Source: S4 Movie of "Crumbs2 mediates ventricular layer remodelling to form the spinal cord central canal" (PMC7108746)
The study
The authors use mouse and chick embryos to study how the long lumen of the embryonic spinal cord is remodelled into the small central canal, in particular the shortening of its dorsal part ("dorsal collapse"), and how the cells of the ventricular layer lining the lumen behave during it.

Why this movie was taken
When many cells are labelled, single cells are hard to follow in mouse slices, so in a few cultures only 1-2 dorsal ventricular layer cells were electroporated. Slices (300 µm) of wild-type mouse thoracic/lumbar spinal cord, dissected at E13, were cultured for about 24 h before imaging. Bright signal is membrane-GFP, which outlines electroporated cells; unlabelled tissue is dark. Single greyscale panel, wide-field deconvolution microscope, 40x objective. Dorsal is to the right. Scale bar 50 µm. 220 frames; frame interval and total time are not stated. Some passages of the paper cite S4 Movie for a chick slice; the movie's own caption says mouse.

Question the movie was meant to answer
How do the shape, orientation and position of individual labelled dorsal cells change, if at all, over time?

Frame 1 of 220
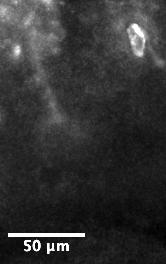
The system is the dorsal ventricular layer of the embryonic mouse spinal cord, a layer of neural progenitors around the lumen. In a pseudostratified epithelium each such cell normally keeps an apical end-foot at the lumen, held to its neighbours by adherens junctions, and sends a basal process toward the pial surface, while its nucleus moves between the two. In mouse thoracic cord this arrangement is already breaking up dorsally at E13.5, and few apoptotic cells are found from E12.5 to E18.5 [PMC6956438]. Rearrangement, detachment or displacement are therefore the likelier fates here than death, although a cultured slice could differ. Sparse membrane-GFP lets one cell's shape and attachments be followed to test this.

At the start, one well-labelled dorsal cell has a compact, elongated body, roughly 20 by 10 µm, whose bright membrane surrounds a dimmer interior, probably mostly nucleus. Its long axis lies roughly across the dorsoventral axis, as expected of a cell still in radial orientation. A faint process lies just dorsal to it, but I cannot tell whether it belongs to this cell. More ventrally, a blurred group of labelled cells is associated with a long, thin process, probably a radial fibre out of focus. Because the lumen and junctions are unlabelled, this frame cannot show whether the dorsal cell is still attached apically; its later shape and position will have to tell us.

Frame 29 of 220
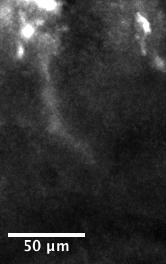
The dorsal cell is remodelling from a compact oval into a small body on a thin process. It first shifts about 5 µm along its long axis, still with a clear membrane rim; then, between about frames 20 and 29, one end tapers and thins. What remains is a dense body about 14 µm long, displaced in the direction of that shift, with a beaded process of similar length reaching back to near the cell's original end. This resembles nuclear translocation along a radial cell, with the wide region moving and the narrow process left behind or re-extended. Apical and basal ends are unmarked, so I cannot say whether the movement is toward the lumen. Partial loss of the body from focus could exaggerate the narrowing, and early fragmentation is not excluded.

The neighbouring dorsal process brightens, its ownership still unclear. The ventral process reaches steadily farther, by roughly 20 µm with a dorsal component, suggesting active extension rather than a static fibre, though drift into focus could contribute.

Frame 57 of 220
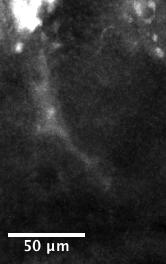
The dorsal cell has re-expanded rather than continuing to shrink. By frame 38 its membrane again encloses a dim, rounded interior about 8-10 µm wide, probably the nucleus, above a tapering tail. The narrow body at frame 29 was therefore a transient shape or focus change, and early fragmentation looks less likely. The body then moves roughly another 11 µm in the same direction. The tail at first lengthens away from it, meeting the neighbouring dorsal process around frames 43-48, which makes shared ownership plausible. From about frame 46 the tail's end follows the body instead, receding by roughly 10 µm by 53, and at 54 the tail is only a short stump. This is consistent with nuclear translocation along a radial cell and then withdrawal of the trailing part, although thinning out of focus could look similar. By frame 57 separate puncta lie between the body and the dorsal process, which itself persists as a rounded bulb. Apical detachment cannot be inferred without a lumen or junction marker.

The ventral process advances nearly 20 µm by about frame 38, then its tip largely stalls. Its shaft broadens and gains a short side spur, suggesting active protrusion or a cell body entering it, though focus remains poor.

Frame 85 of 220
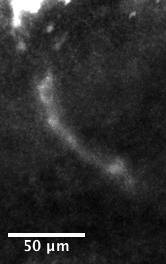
The more ventral labelled structure now behaves like an elongated migrating cell rather than a static radial fibre. Its rear draws away from the bright cell group by about 10-14 µm, while its front wavers and then gains about 15 µm dorsally. The front swells at frame 71, briefly forks at frame 80 and is swollen again at 85, resembling a leading process probing its surroundings. The side spur is gone by frame 76. At the rear, membrane now surrounds a dimmer pocket about 8 µm wide, possibly the nucleus, so the cell may be pulling up its tail behind an advancing front. An axon sliding into focus remains possible, and detachment from the lumen is unproven.

The dorsal cell loses its rounded, ringed body at about frames 59-61, when a dense mass roughly 7 µm across takes its place, with small bright pieces beside it by 65. Rounding, departure of the body from focus and fragmentation all fit, so death is possible again. The neighbouring dorsal process, whose bulbous end can be followed without a break, is joined to that region by a straight, bulb-tipped thread at 64-66, with the earlier puncta in the same line. It was therefore probably part of this cell or closely attached to it. The bulb then withdraws in the direction the body had moved and passes beyond the imaged area by about frame 80, consistent with retraction.

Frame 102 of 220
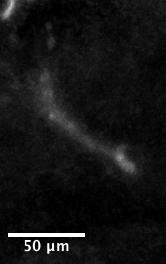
The elongated cell now explores with its front instead of advancing, which strengthens the leading-process reading over a passive axon or radial fibre drifting into focus. Its tip splits by frame 88 into a dorsally directed branch and a side branch reaching about 10 µm. The side branch thickens through frames 91-93, then shortens to a stub by 102, while the other branch pulls back into a bulb, brightens and becomes the main tip. This looks like branch selection, probably by actin-driven protrusion of both branches followed by stabilisation of one. The surviving tip has swung by roughly 10 µm but gained almost no dorsal distance, so the cell is changing direction without net migration.

The rear stays nearly in place and briefly shows a thin trailing filament around frames 93-96, so tail withdrawal has paused. The dim pocket seen at frame 85 does not persist, weakening my suggestion that it was the nucleus. The general dimming at frame 102 includes the background, so it does not indicate loss of membrane-GFP.

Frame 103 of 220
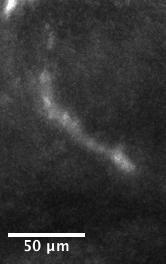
The elongated cell holds its position and shape across this single frame: its dorsal tip and its rear each stay within about 1-2 µm, so the pause in net migration continues. The whole field brightens, unlabelled tissue included, so the gain along the shaft reflects exposure or display scaling rather than new membrane-GFP, in line with the dimming at frame 102.

The losing side branch is now only a faint shoulder on the swollen tip, consistent with its continued resorption, though the change is close to frame-to-frame noise. Bright patches along the shaft sit in different places than before. They could be membrane folds or small swellings, but one interval cannot show that they are moving.

A very faint thread seems to leave the rear toward the small labelled pieces lying in line with it. If real, the cell probably still has a thin trailing process, so the apparent rear may mark where the cell thickens rather than where it ends.

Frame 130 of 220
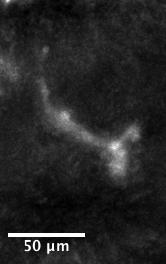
The elongated cell re-forks its leading process and now holds two substantial branches, so it is again sampling directions. The side branch regrows from the old stub's position: a faint spur by frame 107, a thin process through 121, then thicker with a swollen tip and about 18-20 µm long at 130. The former main tip stops gaining dorsal distance and swings ventrally by about 10 µm, staying broad, while the fork itself barely moves. My reading of branch selection, with the stub being resorbed, was premature; the site stayed protrusive, probably through renewed local actin assembly.

The rear narrows from a broad end into a thin tail. Around frame 113 a fine thread visibly joins it to the small pieces in line behind it, which then merge into one rounded bead and shift about 6 µm toward the cell. That supports a trailing process being drawn in. A second labelled structure, out of focus, also appears beside the rear from about frame 104. It meets the rear around 116-119 and then pulls back, so contact with another cell, or overlap at a different depth, is possible there.

A swelling in the shaft at 130 might be the nucleus or gathered membrane, but one frame cannot tell. The labelled membrane as a whole redistributes forward, its centre shifting roughly 10-15 µm dorsally as the rear slims, although the front tip does not advance. Whether the nucleus moves with it is unknown.

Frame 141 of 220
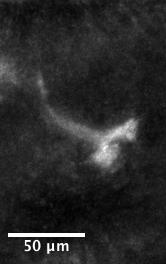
The elongated cell is withdrawing its trailing process while shifting its front toward the regrown side branch. The rear bead barely moves until about frame 133, then travels about 20 µm toward the cell and by 141 is stretched along the line of the tail, touching it. This strengthens the retraction reading and suggests the rear attachment has released, probably with actomyosin contraction drawing the tail in. The out-of-focus labelled structure still lies close to this rear end, so the tail's exact limit is uncertain.

At the front, the former main branch swings ventrally, shortens and rounds into a broad, ruffled swelling, while the side branch thickens, brightens and splays at its tip. That tip gains no lasting dorsal ground, moving instead about 5 µm across the dorsoventral axis, and the fork slips ventrally by about 6 µm; together these lengthen the branch. The side branch now leads most dorsally, but the broad swelling shows that the choice is not final.

The shaft swelling at frame 130 disperses by 132, so it was probably a transient gathering of membrane, not the nucleus. Without a nuclear marker, tail withdrawal alone does not prove that the cell body has advanced.

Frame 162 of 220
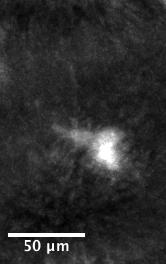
The elongated cell is gathering itself into a compact body: it draws in both its trailing process and its dorsal branch. The tail end comes in by about 35 µm, in steps with a near-pause around frames 148-151, while a swelling slides roughly 15 µm along the shaft toward the front. Around frames 144-146 the tail runs into the out-of-focus labelled structure behind it, and the two look like one band; by 152-155 the tail has come away. It may have been touching a second cell, or simply overlapping it at another depth. The dorsal branch shrinks by about 10 µm, tapers to a spike by about 157 and has merged into the body by 162. The ruffled swelling I treated as a competing branch instead becomes the cell's main mass, roughly 20 by 28 µm.

The body brightens much more than the surrounding tissue, as expected if membrane is packed into a smaller, thicker shape. Actomyosin contraction and flow of cell contents toward the front probably drive this, but tilting through focus could contribute. Because the main mass hardly moves, the rear is catching up without the front advancing. Rounding before division or death is also possible; neither is visible yet.

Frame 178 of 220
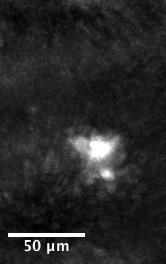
The elongated cell finishes drawing in its trailing process and becomes a compact, multi-lobed body, while pushing membrane out on a new axis roughly perpendicular to the dorsoventral one. The tail end recedes another 13 µm or so by frame 170, rounding into a ventral lobe, then largely stops. The bright mass stays within about 5 µm, so the cell has consolidated without advancing dorsally.

The transverse extension begins as a blunt lobe around frames 165-167 and tapers to a spike by 170. By 173 a bright bead appears along it, becoming more distinct from the body by 178 but still joined by faint membrane. A pointed dorsal corner also persists. Together these suggest a cell losing its single axis and protruding in several directions, probably through local actin assembly and cortical contraction.

The bead could be a swollen process tip, a bleb or an early fragment, so death remains possible. It is much smaller than the main mass, which makes ordinary division less likely.

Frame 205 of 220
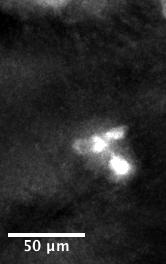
The elongated cell shifts much of its labelled membrane into the transverse extension while protruding dorsally again. Focus or acquisition changes between frames 178 and 179, so the haze that appears around the cell then is not a biological event; its lobes and bead keep their places across the break, which supports following it as the same cell. The bead stays small until about frame 191. A curved membrane outline appears between it and the body around 188-192, then fills into a broad connection at 193-198. From about 199 to 204 the bead enlarges from roughly 8 to 13 µm, becomes the brightest part and moves about 4 µm dorsally, while the link narrows to haze and the old body becomes a slimmer chain of lobes. This fits cell contents flowing through a membrane bridge, probably under actomyosin contraction, with the soma perhaps relocating.

The pointed dorsal corner becomes a spike that gains about 12 µm by 201-202, then shortens slightly by 204. That speaks for active protrusion and retraction, and against a cell already dead, though late fragmentation remains possible. At 205 the spike abruptly looks short and thick and both masses jump roughly 3-6 µm while the surrounding tissue does not. One such frame could be focus or a quick movement, so I do not read it as a trend.

The enlarged bead undercuts my size argument against division. No clear cleavage furrow or chromosomes are visible, and a rounded second cell entering focus could look similar, so separation is unproven.

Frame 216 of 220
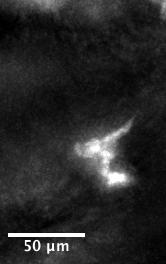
The elongated cell now looks like one branched cell, with its two masses joined by a distinct membrane bridge while its dorsal process holds out. By frame 207 the dorsal spike and the transverse mass are back where they were at 204, so the stubby spike and shifted masses at 205 were a brief excursion or focus change, not retraction and regrowth. The spike's tip then stays within about 2 µm through 216 as a thin, tapered process, which suggests a stabilised protrusion.

The transverse mass also keeps its distance from the body. From frame 209 it puts out a knob toward the old body. The knob grows into a thick, bent bridge that meets the body by 212, then thins and becomes uneven by 216. The mass loses bright area as the bridge fills, so membrane and contents probably flow back along it, and its dorsal side briefly points at 214. This weakens my idea of one-way soma relocation, and also fragmentation.

A second cell making contact, or daughters joined by a bridge, remains possible without a nuclear marker. The main body stays in place: over this interval the cell changes shape and connections, not net dorsal position.

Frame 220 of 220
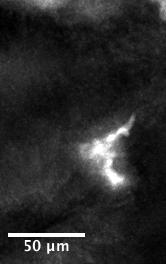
The elongated cell keeps remodelling as a branched cell to the end, drawing its transverse mass into a continuous arm and loading membrane into its dorsal process. The mass loses its blocky shape, becoming a tapered wedge by frame 218 and a slanted arm by 220; its dorsal edge pulls back about 3 µm and the bridge stays unbroken. This strengthens the single-cell reading over a separate fragment, though a closely apposed second cell or daughter remains possible.

The dorsal process gains almost no dorsal distance, but it curves, and at 220 its base brightens and a kink with a short spur appears, perhaps a new branch starting. The ventral lobe dims and its edge shifts about 3 µm toward the body, possibly as contents move forward.

Overall, labelled cells change shape and orientation repeatedly, and this one drew its rear dorsally. Apical detachment and nuclear displacement remain unshown without junction or nuclear markers.

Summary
The dorsal ventricular layer is a progenitor epithelium that loses its pseudostratified order dorsally as the lumen shortens; few apoptotic cells are found in mouse cord then [PMC6956438]. Sparse membrane-GFP shows labelled cells as highly mobile in shape. Times are frame numbers, because the interval is not given. An oval dorsal cell (1) shifted along its long axis, alternating between compact and tailed forms (29-57), consistent with nuclear translocation. Its ringed body gave way to a dense mass and small pieces (61-68), and its last bulb-tipped process withdrew from view by about 80; death or loss of focus are both possible. A more ventral process extended dorsally and resolved into an elongated cell roughly 90 µm long by 85. Its front forked, withdrew and forked again with little net advance (80-130). It then drew in its trailing process, which ran beside a second, blurred labelled structure, and became compact (132-170), probably through actomyosin contraction. From 165 it protruded across the dorsoventral axis and dorsally. By 220 it was a branched cell with two main arms, its bulk near the earlier fork. Focus or acquisition changes abruptly between 178 and 179, so unbroken identity is likely but not proven.

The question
Partly. Shape changes are clear: one cell goes from elongated (85) to forked (130), compact (162-178) and branched (212-220). Orientation also changes: a mainly dorsoventral-oblique axis is lost, and the cell ends with a transverse arm and a dorsal process. Position is less clear. The rear moved dorsally and the centre of the labelled membrane shifted about 25 µm dorsally (85-160), while the front ended no farther dorsal in the imaged field than at 85. The surrounding tissue, however, slid ventrally by roughly 10 µm after 85, so the front may have gained modest ground relative to its neighbours. The first dorsal cell moved its body mainly across the dorsoventral axis (1-57). Without lumen, junction or nuclear markers, the movie cannot show apical detachment, soma displacement or whether the main cell began in the dorsal ventricular layer.

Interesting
1. The leading process regrew a branch where an earlier one had shrunk to a stub (102-130). The site may retain actin regulators or adhesion. The regrowth is fairly sure, the cause speculative. Live F-actin and adhesion reporters, with local actin inhibition, could test it.

2. The cell withdrew its rear before protruding on new axes (132-178). This might be a loss of polarity after detachment, release from the second labelled structure that met its tail (144-155), or a switch in migration mode. The sequence is fairly sure, its meaning uncertain. Imaging ZO-1 or N-cadherin, a centrosome marker and myosin, with and without blebbistatin, would help.

3. A bead grew into a large mass, then became joined to the body by a visible bridge (173-220). It could be contents moving within one cell, incomplete division or contact with a second cell. I favour one cell, with moderate confidence. H2B-reporter imaging in three dimensions, and photoconverting the membrane label in one mass, would distinguish these.

